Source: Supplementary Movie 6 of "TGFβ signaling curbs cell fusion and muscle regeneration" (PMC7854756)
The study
The authors grow primary myoblasts from mouse limb muscle satellite cells, raise or block TGFβ signaling with recombinant protein or inhibitors, and test what this does to the making of multinucleated muscle cells (myotubes).

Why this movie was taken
It is the TGFβ1 condition of a mixing experiment with two labelled populations; companion movies show untreated and inhibitor-treated cells. One population carries H2B-GFP (green, nuclei), was treated with TGFβ1 and was stained with SiR-Actin (red, F-actin). The other carries membrane tdTomato (shown in blue) and was not treated. Both were pre-differentiated apart for 2 days at low density, then mixed 50/50 and re-plated at high density for about 2 more days. Single panel, spinning disk confocal, 20x. The methods give one frame every 10 min over the last 40 h of culture; no clock is printed. Scale bar probably 200 µm (from the matching figure; not labelled in the movie).

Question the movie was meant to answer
How do the treated and untreated cells behave over time, and do they fuse with each other?

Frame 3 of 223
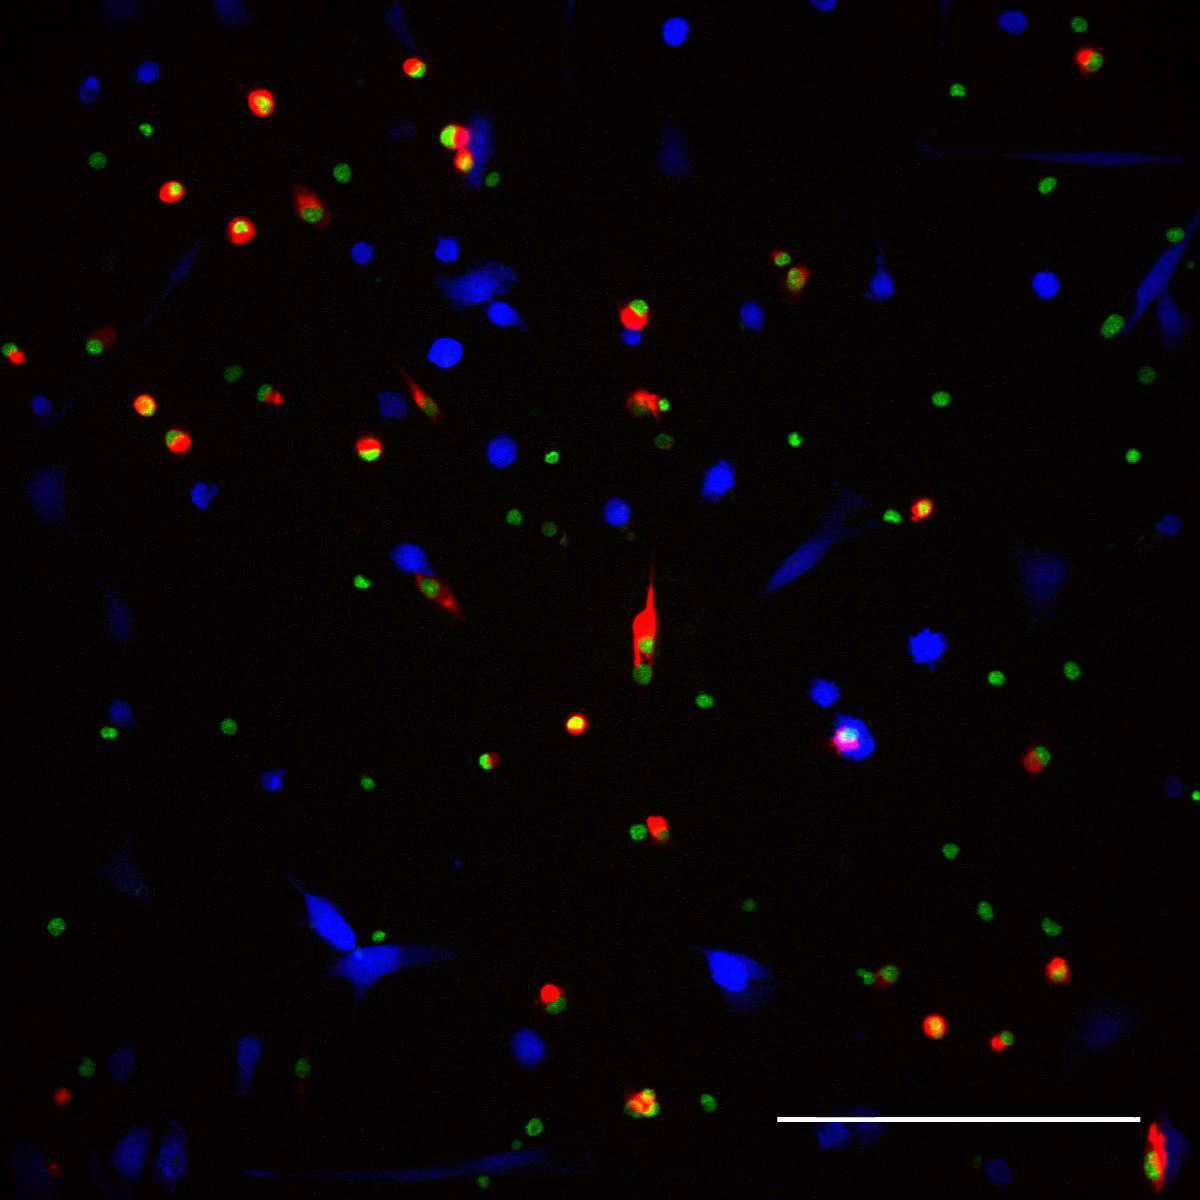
These are mouse muscle precursors after two days of separate pre-differentiation, so many are probably committed myocytes that have left the cell cycle. Such cells normally migrate, align, adhere and remodel cortical actin at their contacts. The fusogens Myomaker and Myomerger then help merge their membranes, so that nuclei come to share one cytoplasm in a growing myotube. The experiment asks whether TGFβ1-treated cells, marked by H2B-GFP nuclei and SiR-Actin, can still fuse with untreated partners carrying membrane tdTomato. A mixed myotube should hold H2B-GFP nuclei inside a tdTomato-bearing membrane that moves as one unit. SiR-Actin is weaker evidence, because the dye can pass between cells.

The culture is still at the single-cell stage, probably recovering from re-plating. Most treated cells are compact, with one nucleus beside or within a rounded actin mass, and many nuclei show little SiR-Actin, so staining is uneven. Several untreated cells have already spread into spindles, while others remain round. The populations are interspersed, with a few touching pairs. One tdTomato cell overlaps H2B-GFP and actin signal, and one actin-rich spindle lies against two nuclei; either could be fusion, but stacked or abutting cells would look the same. No large multinucleated myotube is evident.

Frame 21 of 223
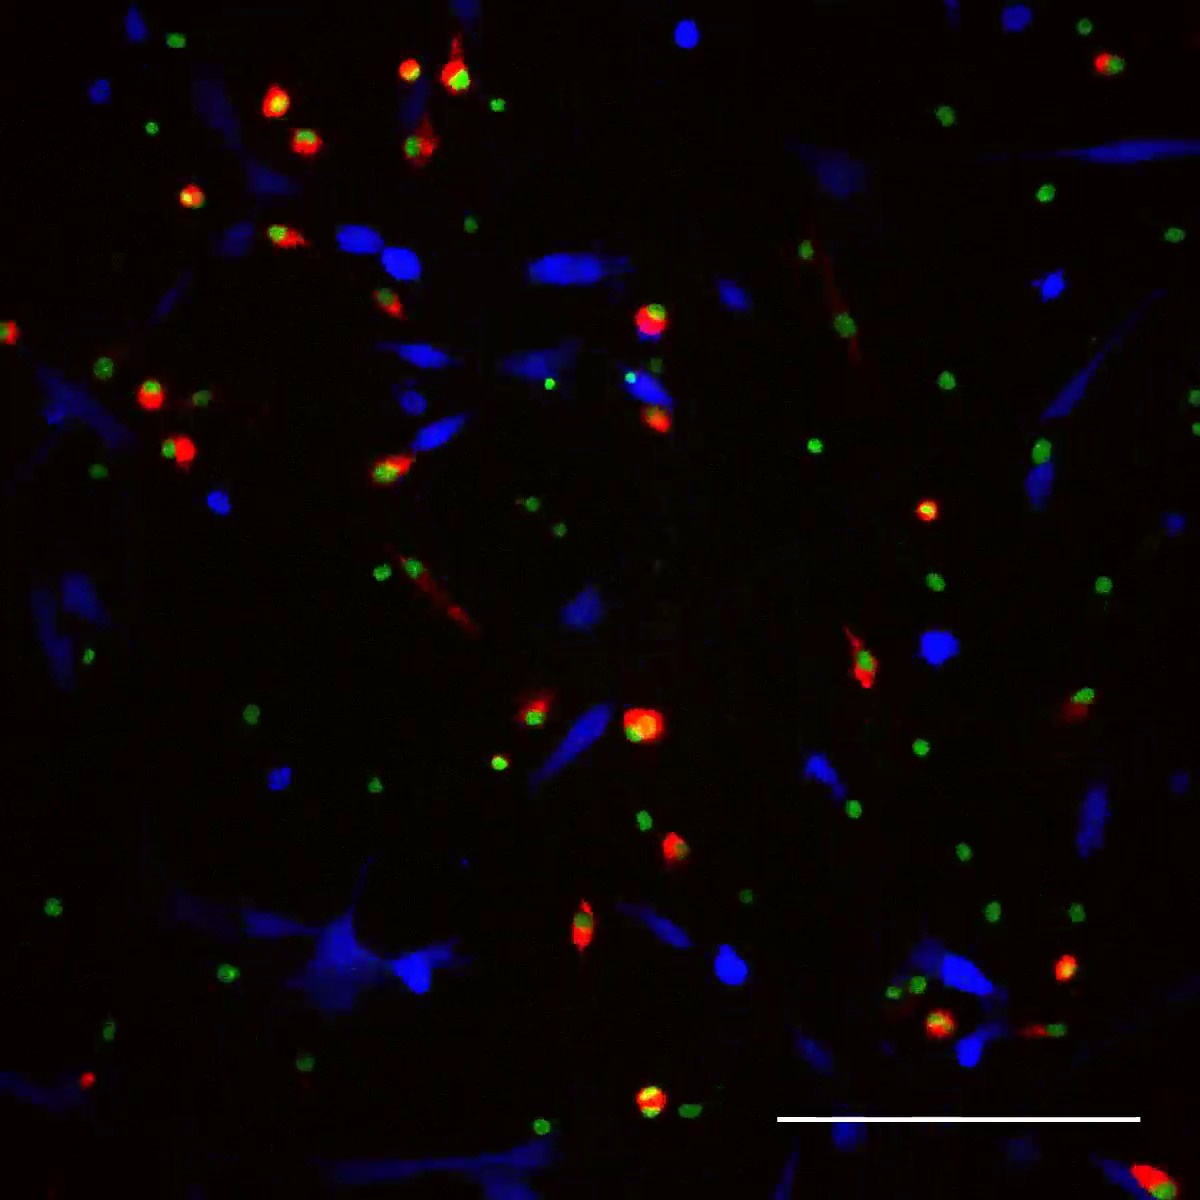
Over about three hours, the untreated cells recover from re-plating faster than the treated ones. Most round tdTomato cells spread into spindles or fans and crawl, and one extends a long process, then appears to retract it as its body moves on. Many H2B-GFP nuclei barely shift, and most SiR-Actin-rich cells stay compact, though a few elongate. TGFβ1 may delay spreading a little, but the untreated SiR-Actin-labelled cells of the companion control also start mostly compact, and their nuclei move no faster; re-plating damage or the dye could therefore explain much of the lag.

Contacts between the populations are mostly brief. The tdTomato cell that overlapped H2B-GFP and actin earlier moves off its treated neighbour, so that pair was stacked, not fused. Another untreated cell leaves one treated partner and reaches a second, which fits searching and adhesion without membrane merger.

The actin-rich spindle retracts into a rounded mass, with its two nuclei still close together, and another nuclear pair now lies along one faint actin strand. Either could be a binucleate cell or two adherent treated cells. No convincing mixed fusion is visible.

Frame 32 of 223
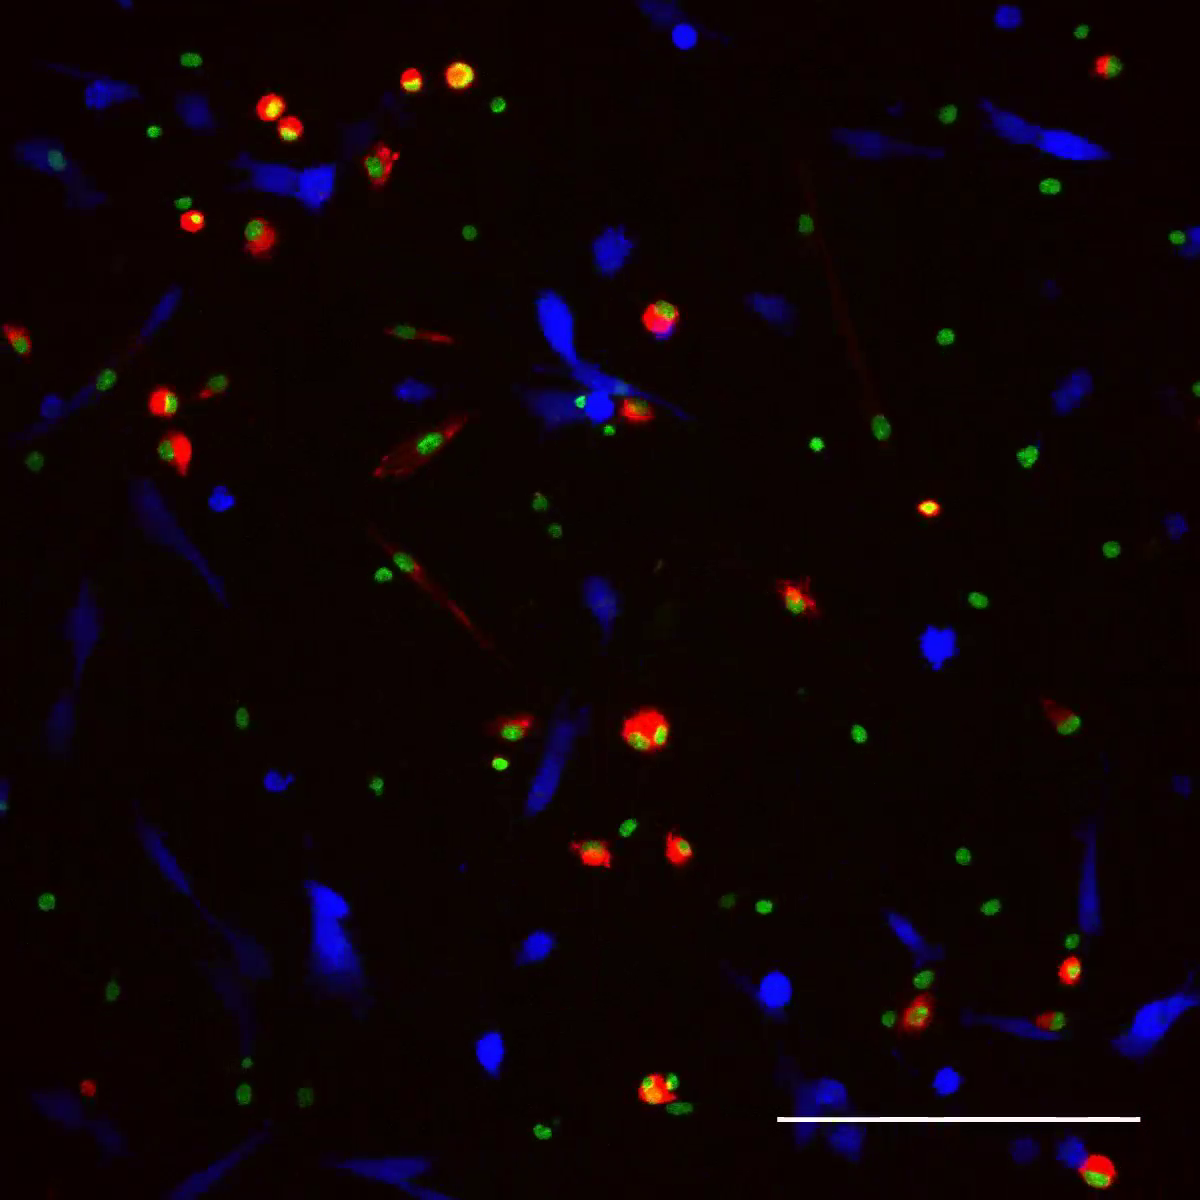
The treated cells are beginning to spread and move, so TGFβ1 has not immobilised them. Over nearly two hours, a compact treated cell flattens into a spindle with streaky SiR-Actin as its untreated neighbour leaves, another elongates, and a third crawls about 50 µm. This probably reflects recovery of adhesion, and softens my earlier reading of slow migration.

Untreated cells remain faster and gather into a loose cluster. Two small, bright H2B-GFP bodies travel among them; their compactness suggests condensed nuclei from dying cells, dragged or engulfed, more than fusion. Untreated contacts are also dynamic: one pair stretches a bridge between its bodies, then shortens without separating.

The treated nuclear pair on the faint actin strand moves from roughly 45 to 120 µm apart, fitting either an elongating binucleate cell or two cells pulling apart. Near the field's edge, an H2B-GFP nucleus enters with a tdTomato cell. This is the best mixed-fusion candidate so far, but overlap remains possible until they are seen travelling together for longer.

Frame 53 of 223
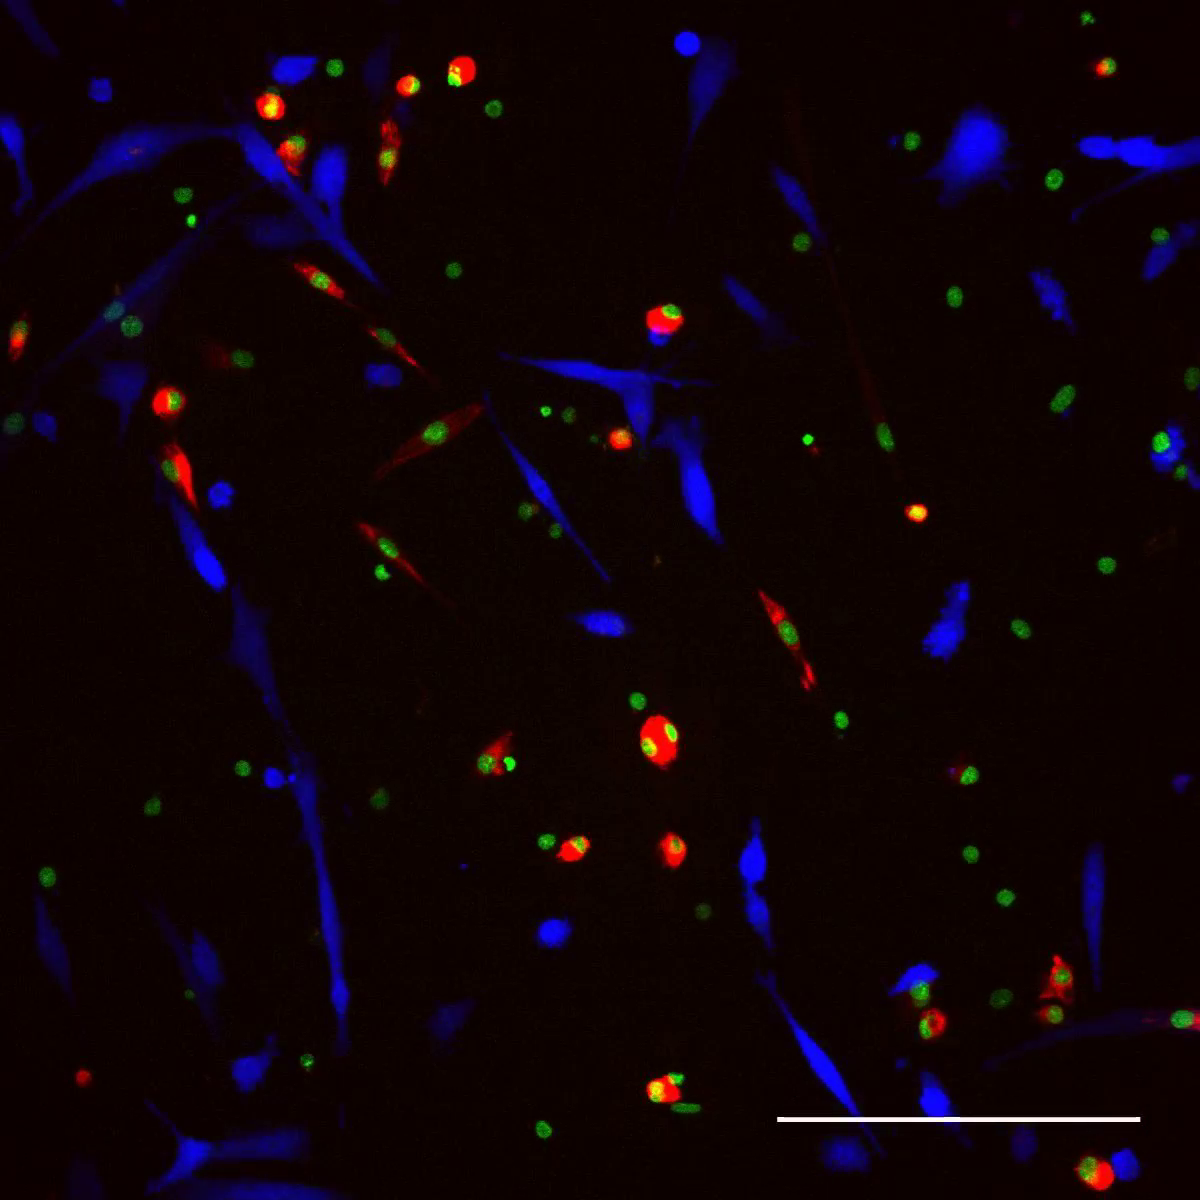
The untreated cells are now lining up end to end, the step that usually precedes fusion. Several tdTomato spindles join into a chain about 250 µm long and hold it for more than an hour. Without a nuclear label in these cells, aligned neighbours and an early myotube look alike.

Treated cells elongate too, but travel less: one compact cell becomes a spindle with SiR-Actin at both tips, another leaves its rounded state and points toward a treated neighbour. Many remain compact, including the large actin mass with two nuclei. The pair on the faint strand stays about 120 µm apart, favouring one stretched binucleate cell over cells pulling apart.

An untreated cell lies along a treated process, then leaves as that process shortens, so contact did not lead to fusion. The untreated cluster disperses without the small H2B-GFP bodies, supporting debris. Two tdTomato spindles overlap treated nuclei, one with streaky actin at the field's edge; both are only candidates for mixed fusion.

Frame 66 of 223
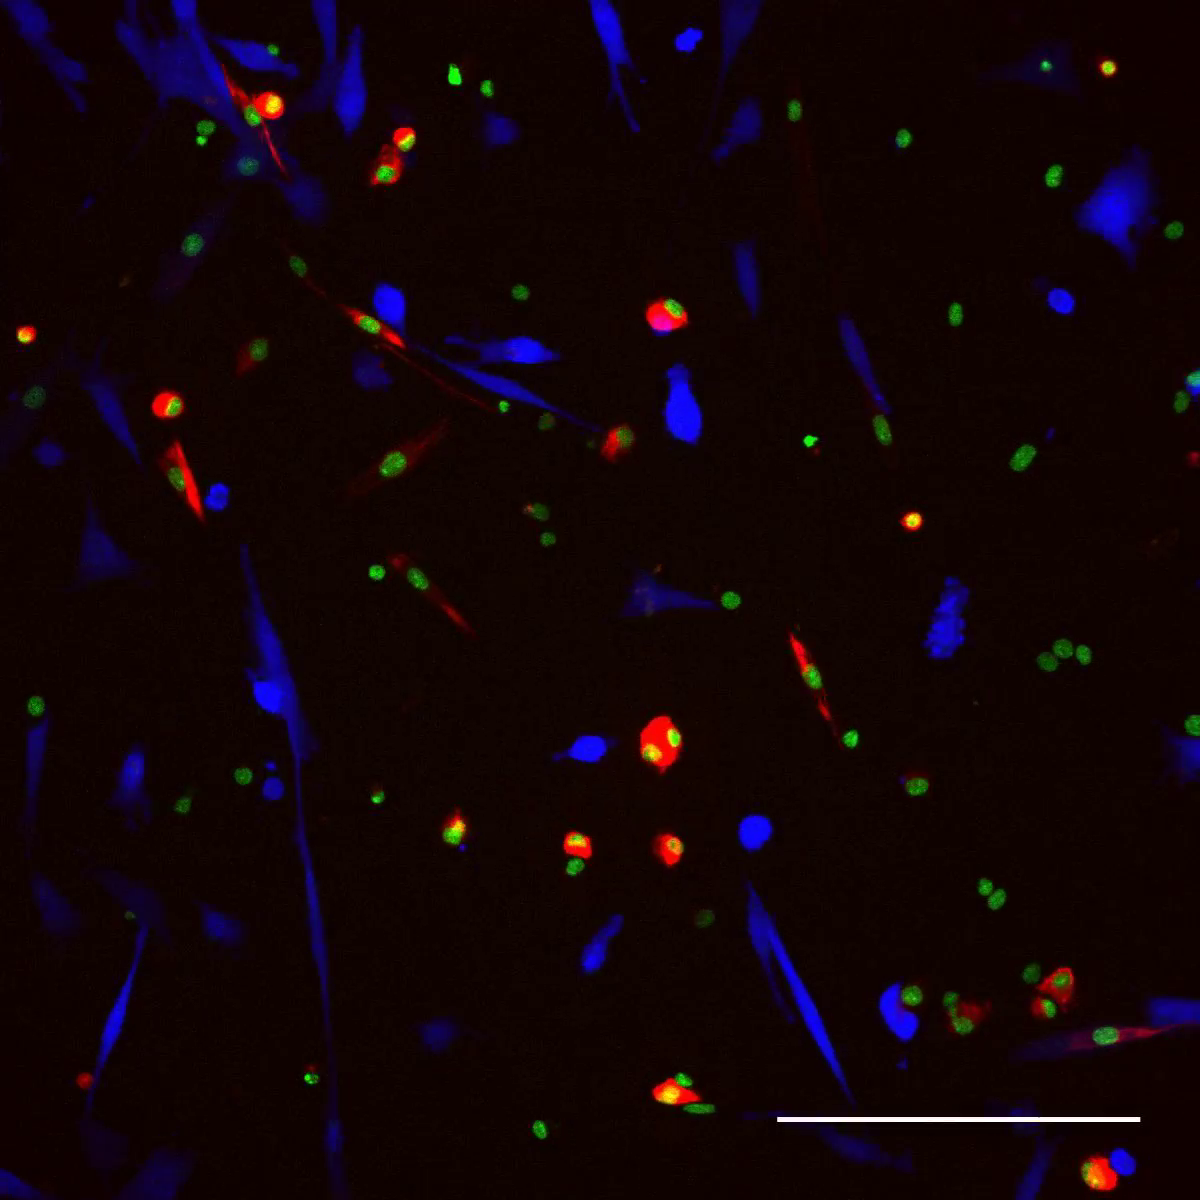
The strongest sign of mixed fusion so far comes from cells travelling together. At the field's edge, a treated nucleus moves about 40 µm further into view while still sharing one spindle with streaky SiR-Actin and tdTomato, as one cytoplasm would. In the cluster near the upper left, two H2B-GFP nuclei also seem to advance with dim tdTomato, but overlap is harder to exclude there.

The untreated chain stretches to roughly 350 µm while a rounded cell joins and shuttles along it, so adhesion and fusion remain unresolved. Another untreated spindle slides down the faint treated strand to its lower nucleus with its tdTomato still confined, suggesting contact guidance before any fusion.

That strand's upper nucleus travels late and quickly, widening the gap to about 180 µm. This could be nuclear transport in a binucleate cell or a second cell crawling, so my earlier preference weakens. Other treated nuclei gather into tight groups, from adhesion, fusion or perhaps division; the large binucleate actin mass stays compact.

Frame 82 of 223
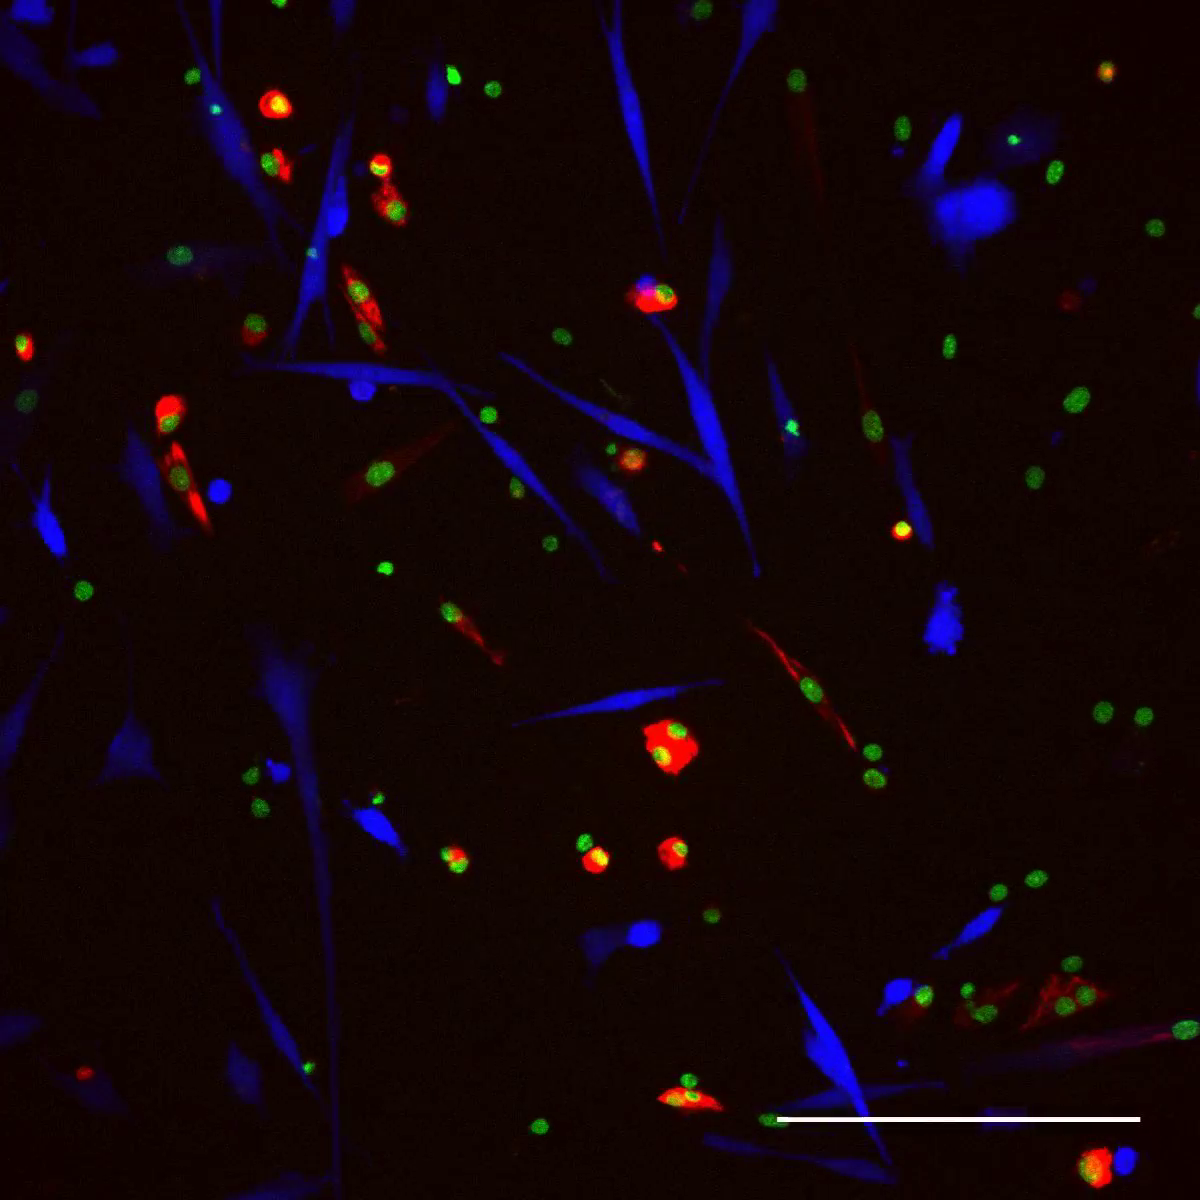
The untreated cells keep extending into long spindles and meeting at their tips, while contacts with treated cells again mostly end without merger. One untreated spindle slides past the lower nucleus of the faint treated strand and leaves it behind, so it was using the strand as a guide. Another touches a treated spindle's tip, then backs away trailing SiR-Actin fragments, probably torn-off process or debris. The rounded cell also leaves the long untreated chain, showing it had only adhered.

Untreated cells now carry several small, bright H2B-GFP bodies, probably engulfed remains of dying treated cells, so these should not be counted as fusion.

Treated cells are spreading further: a lower-right group flattens with streaky actin around three nuclei, and two nuclei draw together in one shortening actin body, through fusion or contraction. The edge candidate survives: its nucleus moves about 45 µm while the tdTomato- and actin-bearing spindle lengthens the opposite way, as in one shared cytoplasm, though overlap remains possible.

